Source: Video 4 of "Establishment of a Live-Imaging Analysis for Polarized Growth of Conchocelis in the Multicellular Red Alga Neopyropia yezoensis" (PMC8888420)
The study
The authors set up live imaging of conchocelis, the filamentous sporophyte stage of a marine red alga (strain U-51), grown attached to the coverslip bottom of a plastic dish. They use it to study tip growth, cell division and chloroplast behaviour in the apical cells at the ends of the filaments.

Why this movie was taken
It is part of the basic description of cell division, at shorter intervals than their long-term imaging. It shows a conchocelis apical cell, with no drug or dye treatment mentioned; the small frame appears to be the enlarged division region from the matching figure. Grey is bright field; red is chloroplast autofluorescence (561 nm excitation, spinning-disc confocal). Single merged panel. Each frame is a maximum projection of 5 planes 1 µm apart, one every 3 min; the printed clock runs from 0 to 240 min. No scale bar is visible in the frames supplied.

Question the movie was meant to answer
How do the cell and its chloroplast change at the division site during cytokinesis, and with what timing?

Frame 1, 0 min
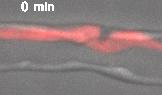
This is a stretch of a conchocelis apical cell, the only cell of the filament that elongates and divides; each division leaves a new tip cell and a non-dividing neighbour [PMC12299721]. The plastid runs as a long ribbon along one side wall. The clear space beside it is most likely vacuole, and the pale strip on its far side, bounded by a dark line parallel to the outer wall, is best read as thin cytoplasm lining the opposite wall of the same cell. The autofluorescence comes from photosynthetic pigments; red algal phycoerythrin absorbs near this excitation [PMC4364535]. It maps the chloroplast but not the nucleus, membrane or new wall. Red algal cells studied so far furrow inward without a plant-type cell plate [PMC7169423], and new septa are commonly incomplete, with a central pore that a pit plug may later fill [PMC5349422]. Plastids are divided by their own constricting ring [PMC4164004]. The movie asks how these two events are coordinated, since each daughter must inherit a plastid.

At the start the cell appears undivided: no cross-wall is resolved, and the chloroplast is still continuous. It detours around a small pigment-free pocket against the outer wall, which is probably cytoplasm, perhaps with the nucleus, or a small vacuole displacing the plastid. An early furrow cannot be excluded without a nuclear or membrane marker.

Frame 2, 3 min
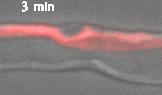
The chloroplast is being reshaped quickly around a pigment-free pocket but has not divided: it remains continuous through a narrowed bridge pressed inward, away from the outer wall. The pocket now lies about two-thirds of a cell width along the filament from where the first one was, and plastid fills the earlier place.

The far wall has not moved, so this is a real change inside the cell. Either the pocket travelled, or one closed while another opened, within 3 min; an interval this long cannot tell these apart. Its contents, probably cytoplasm with or without the nucleus, displace the flexible plastid. The bright thickening in the thin cytoplasm along the opposite wall has also moved in the same direction, so cytoplasm may be flowing toward this part of the cell.

The outer wall arches over the pocket rather than indenting, and no cross-wall is resolved. Cytokinesis is not yet evident.

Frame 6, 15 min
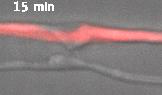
The plastid is still one piece, and its shape fluctuates without constricting progressively toward division. The pigment-free pocket partly fills by 6–9 min, reopens by 12 min and is shallower again at 15 min, while the bridge beside it persists. The pocket keeps roughly the same place along the cell, so cytoplasm seems to be collecting at one site. Across the vacuole, the thin cytoplasm on the opposite wall also swells, low at 6 min, domed at 12 min and as a compact rounded mass by 15 min. Cytoplasm, perhaps with the nucleus, is probably gathering near both walls.

The largest plastid change comes between 12 and 15 min, on one side of the pocket, where it had been broad and dim: it becomes about a third narrower and correspondingly brighter, while its total signal hardly changes. The cell's far wall keeps its position and bend. The plastid sheet therefore folded or turned edge-on inside a stationary cell; loss or synthesis of pigment is not needed.

At 15 min the plastid-side cytoplasm also projects as a pigment-free V into the vacuole. It may be an early inward bulge at this site, but one frame cannot establish a furrow. No cross-wall is resolved.

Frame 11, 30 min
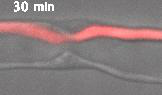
The plastid may be starting to constrict at the future division site, though it has not clearly separated. Its bridge beside the pigment-free pocket is full and bright at 21 min, then pales steadily from 24 min. By 30 min only a thin, dim link, with about half the signal seen at 18–21 min, joins a blunt end on one side to a tapered arm on the other. A constricting plastid ring could cause this, but so could stretching, or a turn that moves the bridge out of the focal planes.

The pigment-free V of 15 min has blunted by 18 min, so it was not a stable furrow. On the opposite wall, the cytoplasmic swelling changes from low to domed to peaked, and by 30 min its peak points straight across the vacuole at the plastid link. Cytoplasm is thus gathering from both walls at one position along the cell, the pocket on the plastid side and the peak on the other. This could be a collar of cytoplasm seen in side view, perhaps including the nucleus, being drawn in at the division plane. No cross-wall is resolved.

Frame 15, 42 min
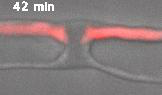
The plastid has now divided, as cytoplasm from the two walls met and widened into a column at the same place. At 33 min the link is still continuous and brighter than at 30 min, so the earlier paling was not steady constriction. It is bent into a V whose tip meets the peaked cytoplasm from the opposite side, and a narrow neck already pinches the clear compartment in two. The link thins by 36 min and is broken by 39 min, while the neck broadens to roughly a third of the cell's width. The gap is about a fifth of the cell's width by then and grows little by 42 min, though the plastid ends become blunter and spread back toward the outer wall. Narrowing before a quick break fits scission by a constricting plastid ring, but stretching by the incoming cytoplasm could contribute; neither is visible here.

The two round-ended compartments are most likely vacuole split by this column, which may hold the nucleus or daughter nuclei. The outer wall is not indented and no cross-wall is resolved. This does not show that cytokinesis has yet to start: in the FM1-43-stained cell of the same study, stained membrane gathers at both walls and a line is forming while the plastid is still continuous, and bright field there barely shows it.

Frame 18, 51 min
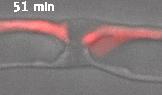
The cell holds its cytoplasmic bridge in place while one of the two daughter plastids reshapes its new end. The column and the pigment-free gap keep nearly the same width, so the separation seen by 42 min was a quick step rather than continuing retraction. No cross-wall or wall indentation is visible, so any septum or furrow is still too small to resolve.

On one side, the plastid sends a dim lobe over the rounded end of the vacuole, starting at 45 min and broadening through 48 and 51 min. This is too fast for growth or new pigment, so existing plastid is probably sliding or unfolding through the thin cytoplasm around the vacuole; a sheet seen face-on would look dimmer than the edge-on band. Its brighter end also draws away from the outer wall by 51 min, leaving unpigmented cytoplasm there. Cytoskeletal pulling or displacement by cytoplasm or a nucleus could do this. The other daughter plastid stays band-like, so this response is not symmetrical.

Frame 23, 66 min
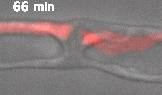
The daughter plastids keep remodelling their new ends while the cytoplasmic column between them persists. The lobe I described at 45–51 min was not steady spreading: it is almost withdrawn by 54 min, when that plastid is again a bright band, then re-forms by 57 min as a rounded, dim expansion set back from the compact bright end. It stays rounded through 63 min and by 66 min has lengthened along the cell. Such reversals in 3 min fit a flexible sheet folding and turning face-on, moved by cytoplasm or the cytoskeleton; it may drape over a rounded body such as the vacuole end or a daughter nucleus, but nothing here marks one.

From 57 min this plastid also leaves the outer wall, and unpigmented cytoplasm fills the space. The other daughter stays band-like, but its end flares along the wall into the column by 63 min, narrowing the plastid gap there without rejoining. The outer wall is not indented and no septum is resolved nearly half an hour after the plastid divided. A thin membrane partition could already be growing inside the column below bright-field contrast, so this is a delay in seeing a septum, not necessarily in starting one.

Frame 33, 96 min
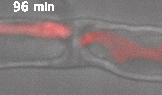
The cell keeps its two plastids apart, and a faint line begins to show inside the cytoplasmic column, probably the first visible trace of the septum. It starts to stand out in mid-cell at about 78–84 min and by 96 min is a clearer pale streak running toward the outer wall. Its far end is still weak. Refraction at cytoplasmic edges could contribute, but the line recurs at the same place while the contents around it change. Its stronger middle does not prove outward growth, because a disc seen edge-on is deepest there.

Both daughter plastids are now remodelling near the division site. One stays a bright band against the outer wall through 81 min; by 87 min its end is swollen, the stretch behind is dimmer, and pale cytoplasm separates it from the wall. The asymmetry I noted earlier was therefore partly a delay of about half an hour. The other plastid's end reaches back toward the outer wall at 72–75 min, compacts by 81 min, then arches over the rounded vacuole end from 87 min, its lobe still pointing across the vacuole.

Between that plastid and the outer wall, a rounded clear body bulges at 78–84 min and is no longer distinct by 87 min. A small vacuole or vacuole lobe is likeliest; a nucleus cannot be excluded. The opposite vacuole's end flattens by 84–87 min but rounds again by 96 min, so it is not yet held in shape.

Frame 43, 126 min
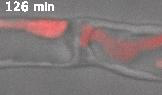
The cell is probably completing its partition: by 108–111 min a cross-wall seems to span the cytoplasmic column, about 70 min after the plastid divided. The pale streak seen at 96 min persists between the plastids and strengthens, its far-side end being the last to become distinct, and from 111 min it reads as a straight, dark-edged band between both side walls. This favours a septum over passing refraction, but closure is unproven without a wall or membrane marker, and a central pore would not be resolved. No inward furrow was clearly seen.

On one side, the rounded vacuole end flattens by 102 min, tilts at 105–111 min, then squares up along the band, probably as cytoplasm shifts in the corner. The other vacuole end stays tapered, with more cytoplasm beside the band.

The plastid on the flattened side returns to the outer wall and compacts into a blunt wedge by 117–120 min. Its sister keeps flexing: its lobe reaches toward the far wall from 102 to about 120 min and draws back only partly by 126 min, while its tip turns along the new boundary without crossing it. From 123 min a separate patch of plastid signal appears deeper in this cell, on the far side of the vacuole. It is probably another arm of the same branched or folded plastid, since no second division was seen.

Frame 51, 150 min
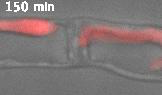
The two daughter cells are probably now settling against a stable partition. The cross-band stays in place and still meets both side walls, and by 150 min both vacuole ends have squared up beside it, separated from it by thin strips of unpigmented cytoplasm. Symmetric flattening on both sides fits a closed septum resisting the contents of two compartments, though closure and any pit plug remain unresolved.

On one side, the plastid retreats from the band between 129 and 138 min, by about a third of the cell's width, and its blunt end becomes rounded, then tapered. Clear cytoplasm occupies the vacated corner, tilting the vacuole's edge at 135–138 min before it straightens. So the similar tilt at 105–111 min need not mean a pliable septum; shifting cytoplasm can explain it.

The sister plastid's lobe is still prominent at 129 min, then flattens into a narrow band by 150 min, probably through sheet folding or rotation, while its hooked tip stays along the septum without crossing. The extra patch of plastid on the far side of its vacuole persists and reaches closest to the septum at 135–144 min before drawing back. One daughter plastid therefore has at least two arms around the vacuole, or one strongly curved sheet, rather than a single ribbon.

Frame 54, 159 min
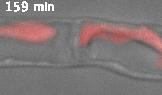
The partition holds while the contents on both sides keep moving, so the daughter cells now change inside rather than at their boundary. The cross-band stays in place between the side walls, and neither plastid crosses it. The sister plastid's hooked end broadens along the band at 153 min, reaching the outer wall, and its flush edge suggests it is pressed against a barrier, though image compression may exaggerate the straightness.

That plastid also spreads a dim lobe over the vacuole at 153 min and largely withdraws it by 159 min, another rapid folding or turning of the sheet. Its far-side arm recedes through 156 min, and by 159 min the main band itself curves across the vacuole into that region and appears joined to it. This supports one curved plastid over two separate ones. The opposite plastid changes more steadily: its tapered end becomes broad, rounded and dimmer, and moves off the outer wall, probably by turning face-on as cytoplasm shifts around it.

The squared vacuole ends I described at 150 min did not last: one loses its sharp edge behind granular cytoplasm and the other rounds beneath the hook. Their shape is therefore weak evidence for septum closure, which remains unproven.

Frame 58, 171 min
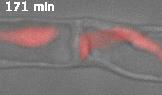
The daughter cells keep their boundary while the plastid on one side slides along it, as though wrapping the end of its new cell. From 162 to 168 min its hooked tip advances along the cross-band from mid-cell almost to the far wall, then stops. At the same time it leaves the outer wall, and clear cytoplasm fills that corner by 171 min. Since one end gains what the other loses, this is probably movement of existing plastid by cytoplasm or cytoskeleton, not growth. The part along the band stays bright, as an edge-on sheet would, while the stretch behind it dims, probably by turning face-on or thinning.

The opposite plastid holds its distance from the band and only reshapes its blunt end. Beside it, the vacuole's edge looks wavy at 162 min but straight and square by 171 min, so the loss of sharpness at 159 min was temporary. That neither plastid crosses the band, even while one moves along it, supports a septum, though closure remains unproven.

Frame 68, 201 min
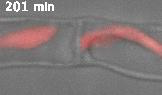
The daughter cells keep their partition while the sister plastid gives up its wrap along it and settles as an arch over the vacuole, so the wrapping I described at 171 min was temporary. The tip withdraws from near the far wall by 177 min. At 180 min the plastid's end is a dim, rounded cup matching the vacuole's rounded outline, probably a sheet seen face-on as it drapes over the vacuole. That makes the vacuole at least as likely as a nucleus to be the rounded body I suggested earlier. By 192 min most of the sheet has slid or turned to one side, leaving a brighter band with a short hook at the septum. The vacuole end now bulges beneath it, with clear cytoplasm filling the corner.

The opposite plastid changes more slowly, from a blunt end to a tilted taper, never approaching the boundary. The cross-band stays straight and wall-to-wall despite this traffic, as a stable septum should, though closure remains unproven.

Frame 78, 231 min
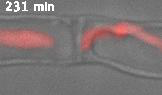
The daughter cells hold their partition while their plastids keep shifting independently. The cross-band remains straight and wall-to-wall. The vacuole edge beside it is square through 222 min, rounds off by 225 min as cytoplasm fills the outer corner, then squares again by 231 min. Cytoplasm therefore moves against a boundary that does not yield, as expected of a septum, though closure and any pit plug remain unresolved.

The plastid on that side swings from a tilt toward the outer wall into mid-cell by 216 min and stays there, its end drawing back and forth a little and changing shape. Its broad, even signal suggests a sheet that has slid around the cell's circumference and is now seen face-on.

The sister plastid spreads a dim lobe over the vacuole at 204 min, nearly withdraws it by 207 min, then lengthens its hook along the septum at 210 min and shortens it by 213–216 min, so its folding continues even after it settled into an arch. By 231 min the arch carries a bright knot beside a narrower, dimmer stretch. Folding or twisting of the sheet is likelier than new pigment, and a single frame gives no evidence of another plastid division.

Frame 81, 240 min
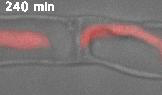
The daughter cells end the movie still partitioned, and the sister plastid loses the knot seen at 231 min without dividing. The knot elongates along the arch at 234–237 min and is gone by 240 min, while the narrow stretch beside it fills out. A reversal within 9 min fits a fold or twist relaxing, not a constricting division site or local pigment synthesis.

On the other side, cytoplasm again rounds the vacuole's outer corner by 234 min. Its edge is smoothly domed at 237 min and obscured by granular material at 240 min, while the cross-band stays straight. That plastid's tip only reshapes, still short of the boundary.

Overall, the plastid separated at 36–39 min, as cytoplasm converging from both walls split the vacuole. A line in the column became detectable at about 78–84 min and read wall-to-wall by 108–111 min. The plastid gap therefore precedes the bright-field septum by roughly 40–75 min, but the start of cytokinesis is not dated by this. In the FM1-43-stained cell of the same study, the membrane partition was already forming before the plastid broke, so the visible band may be a later stage, such as wall thickening. Septum closure, any pit plug and nuclear timing remain unresolved here.

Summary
A conchocelis apical cell carries a long, flexible plastid in cytoplasm surrounding a large clear compartment, most likely vacuole. To make two cells it must divide the plastid, interrupt the vacuole and build a cross-wall.

From 0 to 33 min the plastid stayed continuous while cytoplasm gathered at one site from both side walls: a pigment-free pocket beside the plastid and a swelling opposite it. The two met by 33 min and pinched the vacuole in two. The plastid link thinned by 36 min and was broken by 39 min, as the neck widened into a cytoplasmic column. The column persisted while the daughter plastids reshaped. A faint line appeared in it at about 78–84 min, was clear by 96 min, and by 108–111 min reached both side walls, probably the septum.

That band then held its place to 240 min while plastids and cytoplasm moved on either side. One plastid, which also sent an arm around the far side of its vacuole at 123–156 min, wrapped along the band by 168–171 min and later withdrew; the other drew back from it. Reversals within minutes in a stationary cell, with little change in total plastid signal when measured at 12–15 min, fit sheet folding and sliding better than growth or pigment synthesis.

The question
The movie answers this partly. Plastid timing is clear: the link is continuous at 33 min, thin at 36 and broken by 39, with a gap about a fifth of the cell's width that hardly grows by 42. Cytokinesis is less clear. The cytoplasmic column forms at 33–39 min, but a line is detectable only from about 78–84 min and wall-to-wall from 108–111 min, persisting at 171 and 240 min. The plastid gap therefore precedes the bright-field septum by about 40–75 min. This does not show that plastid division precedes cytokinesis. In the FM1-43-stained cell of the same study, filmed every 10 min, membrane gathered at both walls and formed a line at the division plane while the plastid was still continuous. The line filled in at mid-cell at about the time the plastid broke, between 190 and 200 min, and bright field barely showed it. The converging cytoplasm at 33–39 min may thus be the visible side of inward cytokinesis. Closure, pit-plug formation and nuclear division cannot be timed without membrane, wall or nuclear markers. Each movie shows one cell.

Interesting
1. Cytoplasm converges from both walls and bridges the vacuole as the plastid divides, well before a septum is visible. It may carry an inward-growing membrane, position the nucleus, or both. The convergence is clear; its role is a guess. Membrane, nuclear and vacuolar dyes with actin or microtubule inhibitors would test it.

2. The plastid meets the peaked cytoplasm at 33 min, just before it breaks, and in the stained cell it breaks about when the membrane line fills in at mid-cell. Incoming cytoplasm or membrane might help stretch or sever it, alongside a constricting ring. Confidence is low: this is one event in each of two cells, at 3 and 10 min intervals. Faster imaging with labelled FtsZ or dynamin, and cytoskeletal inhibitors, could separate pulling from ring constriction.

3. The daughter plastids behave differently: one repeatedly folds, sends out arms and wraps along the septum, while the other retreats. This could reflect different daughter fates, since only the tip cell goes on dividing [PMC12299721], or local cytoplasmic movement. The difference is visible, but its cause is uncertain, and turning of the sheet contributes. Volumetric imaging of many divisions with the filament tip identified would test it.

